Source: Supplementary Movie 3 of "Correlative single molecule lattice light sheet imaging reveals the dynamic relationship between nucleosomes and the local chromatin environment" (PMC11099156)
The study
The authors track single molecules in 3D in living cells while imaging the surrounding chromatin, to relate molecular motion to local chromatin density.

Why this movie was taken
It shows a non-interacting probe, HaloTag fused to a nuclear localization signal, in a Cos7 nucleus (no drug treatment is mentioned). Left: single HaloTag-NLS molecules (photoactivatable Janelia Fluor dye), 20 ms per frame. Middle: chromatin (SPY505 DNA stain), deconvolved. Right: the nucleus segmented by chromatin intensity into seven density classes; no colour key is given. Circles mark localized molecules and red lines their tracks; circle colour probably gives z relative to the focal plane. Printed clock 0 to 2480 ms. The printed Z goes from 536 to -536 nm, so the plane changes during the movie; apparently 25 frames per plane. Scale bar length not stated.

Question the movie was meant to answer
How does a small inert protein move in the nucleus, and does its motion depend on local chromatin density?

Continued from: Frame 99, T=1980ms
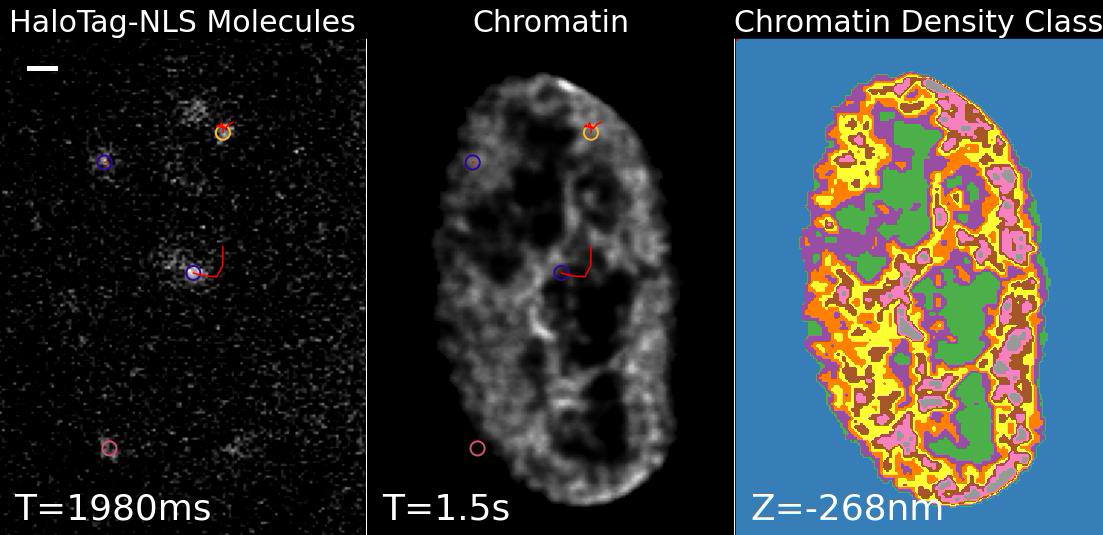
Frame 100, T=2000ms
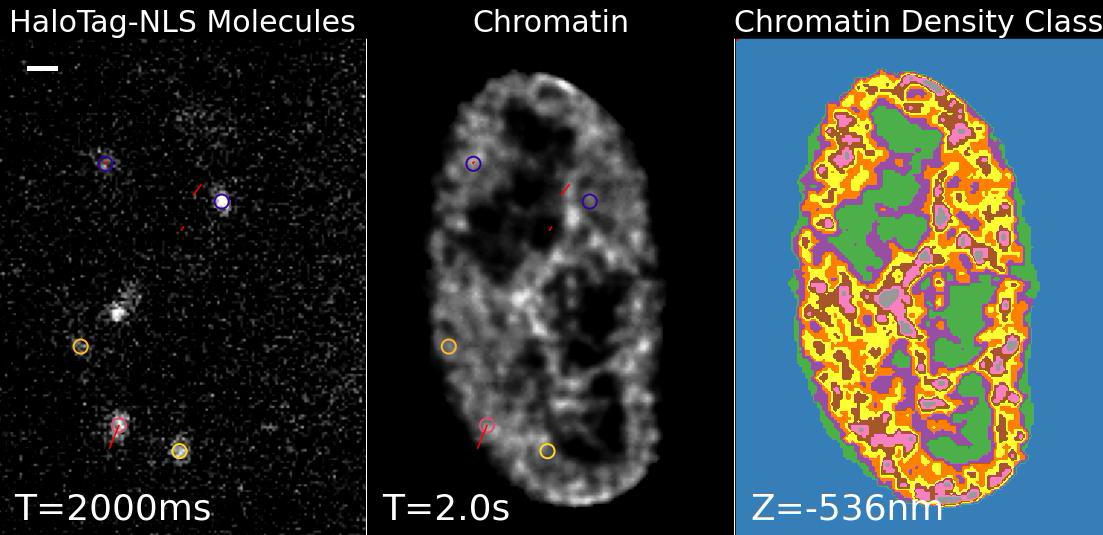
The HaloTag-NLS population again contains slow and mobile molecules as the imaged plane moves another 268 nm to Z=-536. The probes at the upper nuclear edge and central cavity border are not localized at this step. A stationary molecule is rarely lost to such a step, judging by H2B in the companion movie, so release or bleaching is more likely than defocus, though one frame cannot separate them. One probe in chromatin near the edge opposite the dense rim does stay put across the step, probably a slow molecule, though only a short stay is shown.

An elongated, unlinked smear in chromatin left of the central cavity fits a probe moving within the exposure. A compact bright probe appears in chromatin beside the strand between the upper cavities, so DNA-containing regions host both behaviours.

The probe outside the stained nucleus at 1980 ms is now linked to one inside chromatin. My unimported-probe reading is therefore weaker: it may have been inside the sloping nuclear edge at another depth. Import or a linking error remains possible.

The central and lower cavities persist, while chromatin now fills much of the upper cavity nearer the rim, mostly reflecting the new slice.

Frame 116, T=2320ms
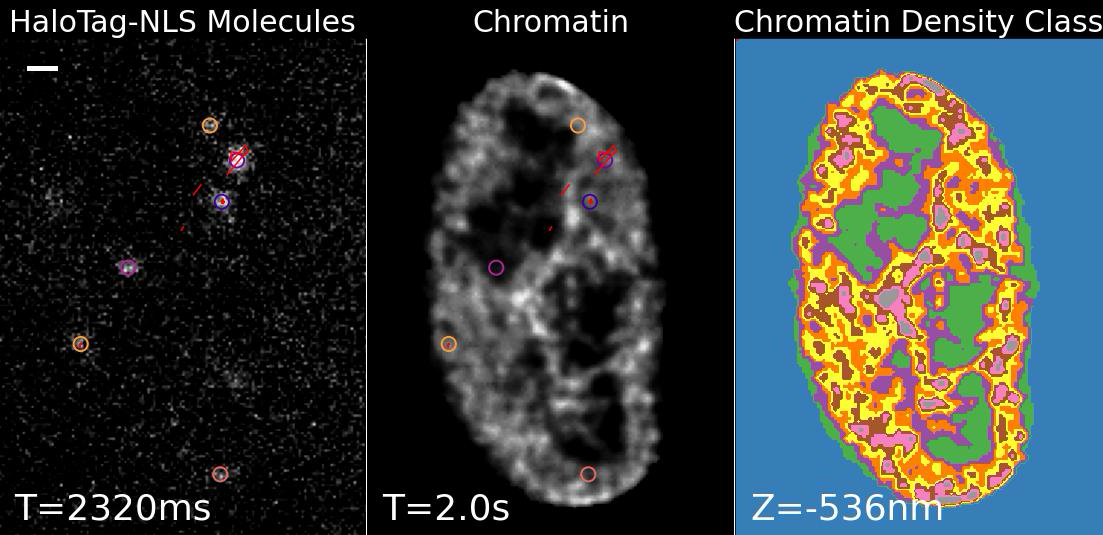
Two HaloTag-NLS probes in neighbouring chromatin behave differently at constant focus. The one beside the strand between the upper cavities, in chromatin of middle density, is localized in every frame through 2320 ms and scatters no more than chromatin-bound H2B does in the companion movie. Stays of 300 ms or more are therefore not peculiar to DNA-poor cavities. From 2100 ms a second probe is tracked just above it, moves toward the nuclear edge by 2160 ms, then shifts back and forth within a small area. Similar crowding should slow both alike, so weak binding probably holds the fixed one. The broad halo around it at 2060 ms may have been the second probe, overlapping it.

Around the lower cavity, probes step between chromatin and the border from 2020 to 2220 ms. Two are localized at once at 2160 and 2180 ms, so this is not one molecule's path. An elongated, unlinked smear follows nearby at 2260 ms. This fits hindered exploration and faster motion side by side.

A dim probe in denser chromatin near the edge opposite the rim is detected intermittently from 2000 ms at nearly the same place, suggesting one slow molecule that blinks or hovers at the detection limit.

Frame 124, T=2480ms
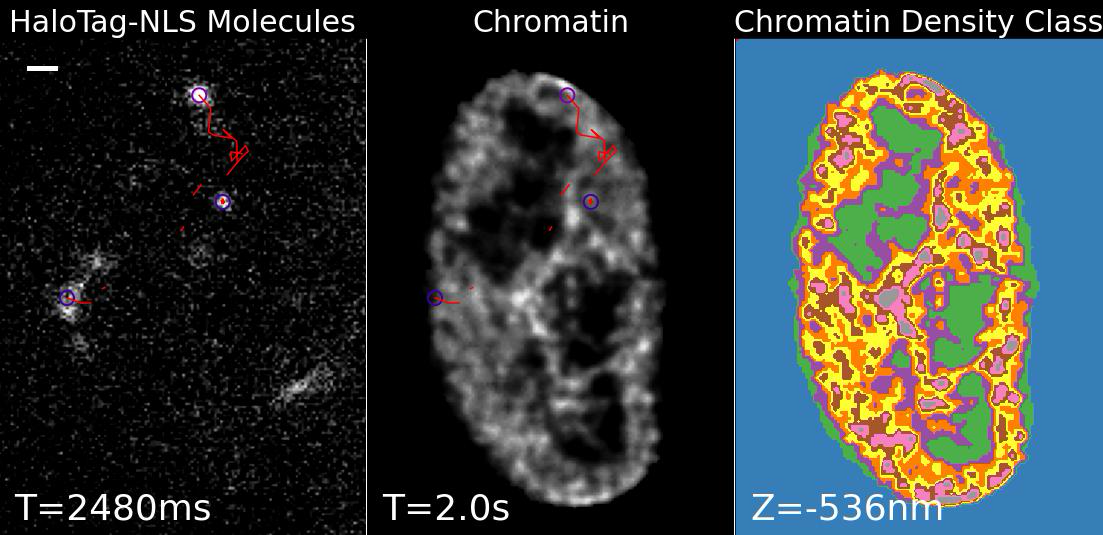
The two neighbouring HaloTag-NLS probes diverge further. The one beside the strand between the upper cavities stays almost fixed to the end, a stay of about 480 ms. This replaces the cavity stays as the longest fixed one seen, and is cut off by the movie's end, so it favours binding not specific to DNA-poor space. The other leaves its small area after 2320 ms and moves stepwise to the upper nuclear edge, as expected if a weak contact loosened. A second localization overlaps it at 2380 ms, so a mixed track is possible. The dim probe near the edge opposite the rim is last localized at 2360 ms, ending an intermittent stay of about 360 ms in denser chromatin.

Left of the central cavities, a compact probe at 2380 ms is joined by a second bright signal at 2400 ms, is broad and uncircled at 2420 ms, compact again at 2440 ms, and ends as a lobed smear at the nuclear edge. Alternating mobility of one probe is possible, but several molecules clearly could contribute. A streak across the opposite edge shows fast motion within 20 ms, but not nuclear export.

Slow and fast probes share similar chromatin, but these few tracks cannot exclude a statistical effect of density.

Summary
HaloTag-NLS is a small imported protein with no designed chromatin partner, so it should diffuse quickly through a nucleus whose DNA is unevenly packed. Dense chromatin lines one nuclear edge and borders DNA-poor cavities that are probably nucleoli. Throughout 0–2480 ms, most probes appeared only briefly or as smears, consistent with fast movement, while a minority lingered. One stayed at the end of a dense chromatin bar until about 400 ms. One track wandered beside the rim from about 260 to 780 ms, possibly joining two molecules. Two probes remained in the central cavity for roughly 400 ms and were lost one after the other, by 940 and by 960 ms. Another became blurred and mobile at 1340–1460 ms. One near the upper edge, in dense chromatin, held from 1720 to 1980 ms, and one in chromatin of middle density stayed from 2000 ms to the end, while its neighbour moved to the nuclear edge after 2320 ms. The plane stepped 268 nm every 500 ms, so the changing chromatin pattern mainly shows new slices. In the companion H2B movie nearly all stationary molecules stay visible across the same steps, so losses there reflect defocus less than motion or bleaching.

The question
The movie answers partly how the probe moves, and does not answer whether density controls it. The smears and turnover at 0–320 ms and the streak at 2480 ms support fast diffusion; 500–940 ms and 2000–2480 ms show slow molecules. About a third of localizations belong to tracks of ten or more, against over nine tenths for H2B in the companion movie, with linking rules that were not identical. Lingering occurred in DNA-poor space (500–940 ms), beside dense chromatin (0–400 ms), in chromatin of middle density (2000–2480 ms) and in dense chromatin (1720–1980 ms), while a bright spot beside the dense border patch vanished within 20 ms (1720–1740 ms). Density, ranked from the stain itself, therefore did not strictly dictate mobility here. Few tracks, possible linking errors, tracking that favours slow molecules and chromatin images updated only every 500 ms leave a statistical effect open. Other work is divided: inert GFP oligomers showed no correlation with chromatin density (PMC2660426), whereas paired measurements in single cells found GFP slightly slower in heterochromatin, most clearly around nucleoli (PMC6428914).

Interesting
First, a supposedly inert probe stays nearly fixed for 400–480 ms in both a cavity and chromatin, the latter as still as bound H2B. Halo-NLS is overwhelmingly unbound in human cells (PMC5809147), so these are probably rare. The basic NLS may bind RNA or proteins, or the dye may stick. I am fairly confident of the stays but not their cause. HaloTag without an NLS, free dye and a nucleolar marker would test this.

Second, some probes seem to switch between compact and blurred states (1340–1480 and 2380–2480 ms), perhaps through short-lived contacts. Confidence is low, since defocus or a second molecule, visible beside the later one at 2400 ms, could look alike. Sparser activation, shorter exposures and volumetric tracking at constant focus would help.

Third, chromatin along the dense edge is about 1.6 times as bright as along the opposite edge at 536 nm but only about 1.1 times at −536 nm, as the outline shifts while interior chromatin keeps its place. The lamina probably slopes, so some planes cut its chromatin obliquely, although heterochromatin may really be asymmetric. Confidence in the change is moderate. A full z-stack with lamin and H3K9me3 labels would distinguish these.

